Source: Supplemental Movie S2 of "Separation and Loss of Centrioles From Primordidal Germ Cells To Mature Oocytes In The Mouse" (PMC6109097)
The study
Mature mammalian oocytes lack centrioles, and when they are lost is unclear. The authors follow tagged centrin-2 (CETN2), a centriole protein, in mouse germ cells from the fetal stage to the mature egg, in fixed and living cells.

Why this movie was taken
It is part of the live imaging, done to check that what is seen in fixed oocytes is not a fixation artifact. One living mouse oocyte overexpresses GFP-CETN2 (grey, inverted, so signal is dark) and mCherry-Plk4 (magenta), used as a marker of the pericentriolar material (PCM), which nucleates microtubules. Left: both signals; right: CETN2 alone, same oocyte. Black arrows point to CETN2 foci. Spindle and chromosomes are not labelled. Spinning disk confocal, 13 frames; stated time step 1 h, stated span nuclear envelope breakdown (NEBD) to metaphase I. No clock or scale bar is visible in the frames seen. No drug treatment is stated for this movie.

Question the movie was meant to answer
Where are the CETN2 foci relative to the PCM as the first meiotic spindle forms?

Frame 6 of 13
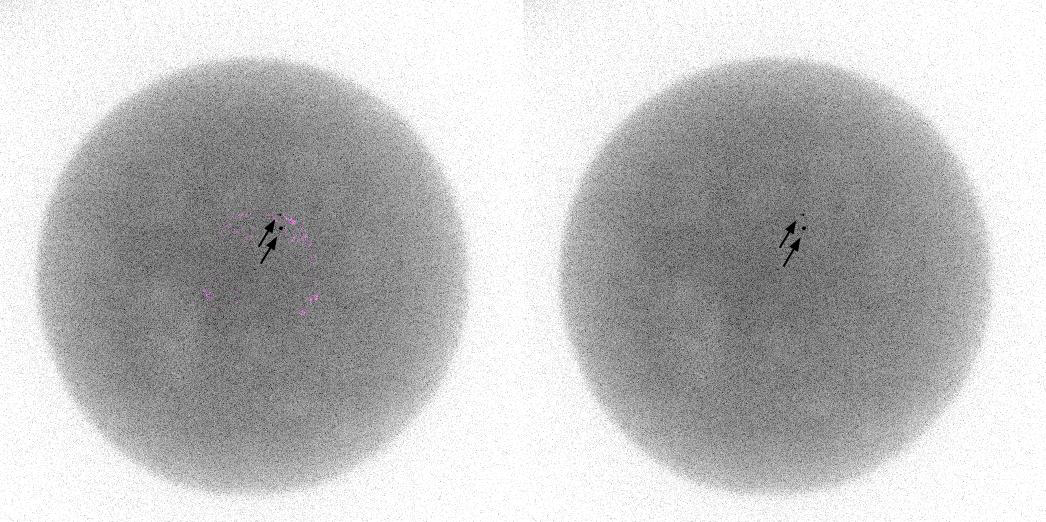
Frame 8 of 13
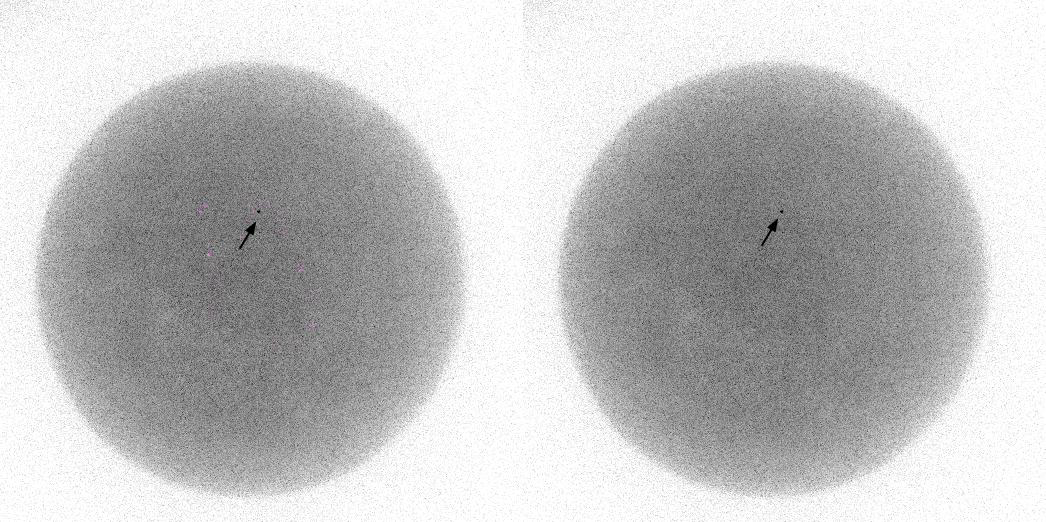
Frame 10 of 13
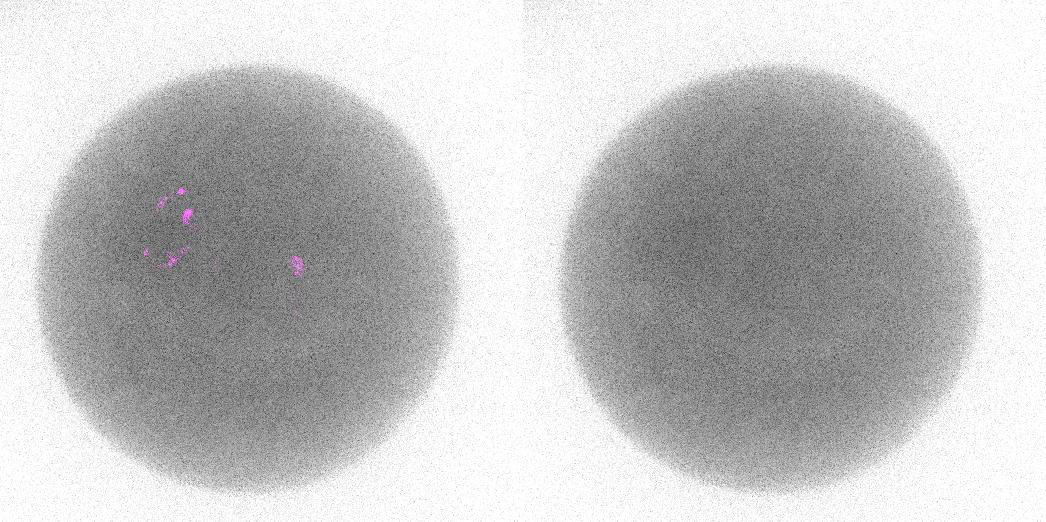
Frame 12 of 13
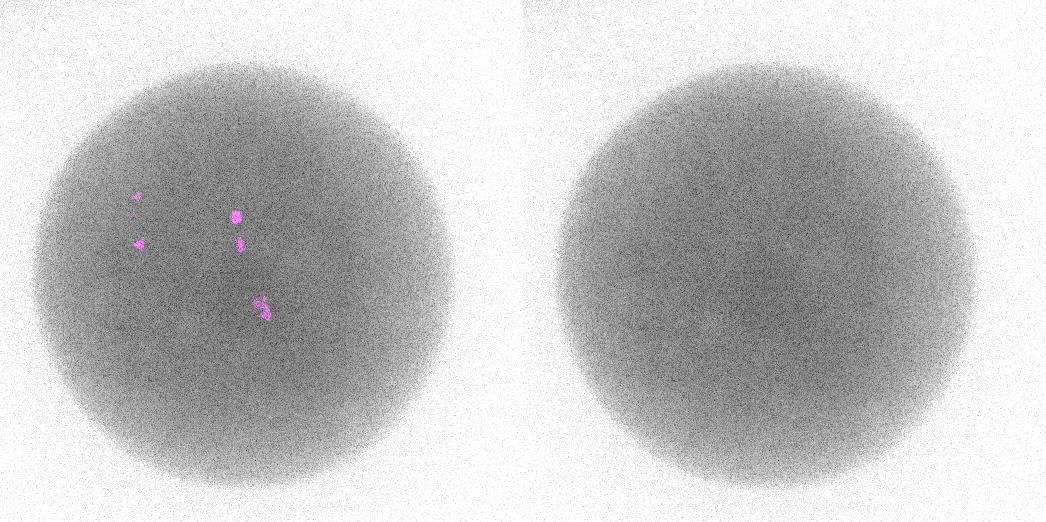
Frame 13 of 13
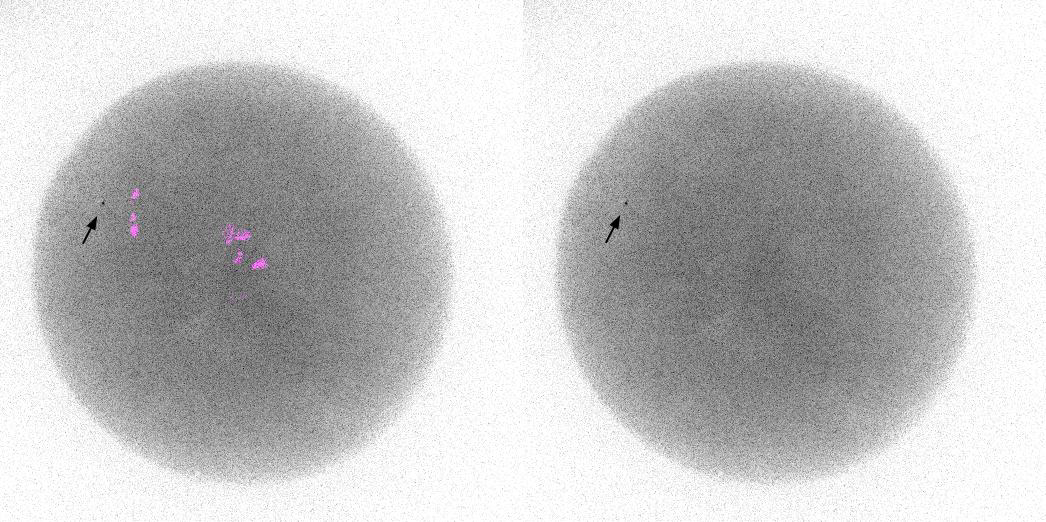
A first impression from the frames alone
Late CETN2 foci appear on opposite sides of the presumptive spindle, the last one outside marked PCM. Frames: in frame 11 a tiny CETN2 focus touches a clump of the deeper Plk4 group. None is seen in frame 12. In frame 13 a sharp focus lies beyond the cortical group, less than a tenth of an oocyte diameter from its Plk4 and with no Plk4 of its own. Relative to the oocyte centre the two positions differ by about 0.4 of a diameter. Inference: these are more likely two foci, one near each side, visible at different times, than one focus crossing the spindle within two hours. The cortical one may have been shed from a pole, may be held at the end of astral-like microtubules, or may belong to a cytoplasmic organising centre. A focus beyond the outer pole would be well placed to enter the polar body, a possible disposal route, but this movie ends before extrusion.

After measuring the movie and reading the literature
Centriole remnants near both spindle ends, one apart
In one egg, a dot of a centriole protein is seen at the inner end of the presumed spindle and, two frames later, a dot lies just beyond the outer end; the paper already reports this loose attachment and shows such dots entering the polar body.

The test that would decide this, tracking foci in 3D, cannot be run: the movie offers one hourly image of one oocyte. The repeat in the sister movie came out against late foci on both sides.

Mouse oocytes build the first meiotic spindle from PCM clumps, marked here by Plk4, that gather into two groups. The question is where remnant CETN2 foci then sit.

The observation holds. In frame 11 a focus (z 8.4-8.6) touches the deep group; in frame 13 one (z 12.5-13.0) lies on the cortical side, against noise near 5. With the cortical group at 0 and the deep at 1, they lie at 1.18-1.30 and -0.26 to -0.29, whichever clumps are grouped. The second is 0.066 oocyte diameters from displayed Plk4, and they are 0.42 diameter apart. Frames 9, 10 and 12 are blank. Equal spots would be detected there, but one at half the frame 11 contrast usually would not, so foci may be merely out of plane.

Two foci are favoured, at about 60%, because one focus would have to exchange ends while the axis barely turned. Distance alone does not settle it: in S1 a focus moved 0.30 diameter in an hour, on the same side as its Plk4 group. Against two foci, no late frame shows both (0 of 3), S1 has no clear deep focus in frames 9-14 (0 of 6), and the paper counts more than one doublet in only 6 of 31 metaphase I oocytes.

That the outer focus lacks PCM is not shown. Faint magenta is cut to zero, and in S3 a focus bare in frame 5 is followed by one in a Plk4 halo at a similar place. Shedding, tethering and a cytoplasmic centre are untested.

An outer focus recurs in 1 of 2 other movies: S1 frames 10-14, clear in 3 of 5, before foci appear in the polar body at frame 15. Hourly sampling does not prove identity.

The source paper already has each element: weak PCM association, citing this movie, and entry into the polar body; an outer focus then polar body foci in Fig. 7D; foci at both poles in Fig. 2; foci off gamma-tubulin and location counts in the supplement. Arrows mark both spots. Starfish also discard centrioles in polar bodies.

Verdict: real, reasonably read, already reported. Left over is only whether this oocyte's two spots are different remnants with different fates, which this movie cannot answer.

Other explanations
1. One focus changing ends in two hours, about 25%. For: one seen at a time; 0.30 D in one hour in S1; most fixed metaphase I oocytes have one doublet (25 of 31). Against: the S1 step followed the Plk4 group on its own side; here ends would be exchanged while the axis barely turned.
2. The frame 13 focus is a GFP-CETN2 aggregate, about 13%. For: aggregates without gamma-tubulin are numerous in growing oocytes; this oocyte overexpresses CETN2. Against: on-axis position, and similar look to earlier foci.
3. Noise or a file artefact, under 2%.
4. Compatible with all: Plk4 around the frame 13 focus is out of plane or below display; not excluded.

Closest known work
PMC6109097 (source, opened): nearest. Same protein, stage, loose PCM association, both-pole foci and polar body fate; left over is only whether frames 11 and 13 of this one oocyte show two foci. PMC10645514 (review, passages opened): starfish extrude centrioles in polar bodies; there they sit at the poles, here the outer one lies off displayed PCM in a mouse. PMC5674873 (passages opened): Plk4 localises to mouse oocyte MTOCs, supporting the marker; no CETN2 foci in the passages read. PMC4501430 (abstract only): MTOC fragmentation and regrouping into two poles; no centrin in the abstract.

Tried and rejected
Noise and detection tests: noise rejected; blanks do not prove absence. Repeated frames rejected. Faint Plk4 at the frame 13 focus: unmeasurable, display is zero. Distance as proof of two foci: rejected (0.30 D in one hour in S1). Sensitivity to grouping: positions hold at 1.18-1.30 and -0.26 to -0.29. Search for late foci on both sides in S1: came out against (0 of 6). S1 axial values for frames 7 and 9 discarded, grouping failed. In S3, several automatic peaks are arrows, so distances were read only at spots seen in a check. Five literature searches gave nothing closer than the source.

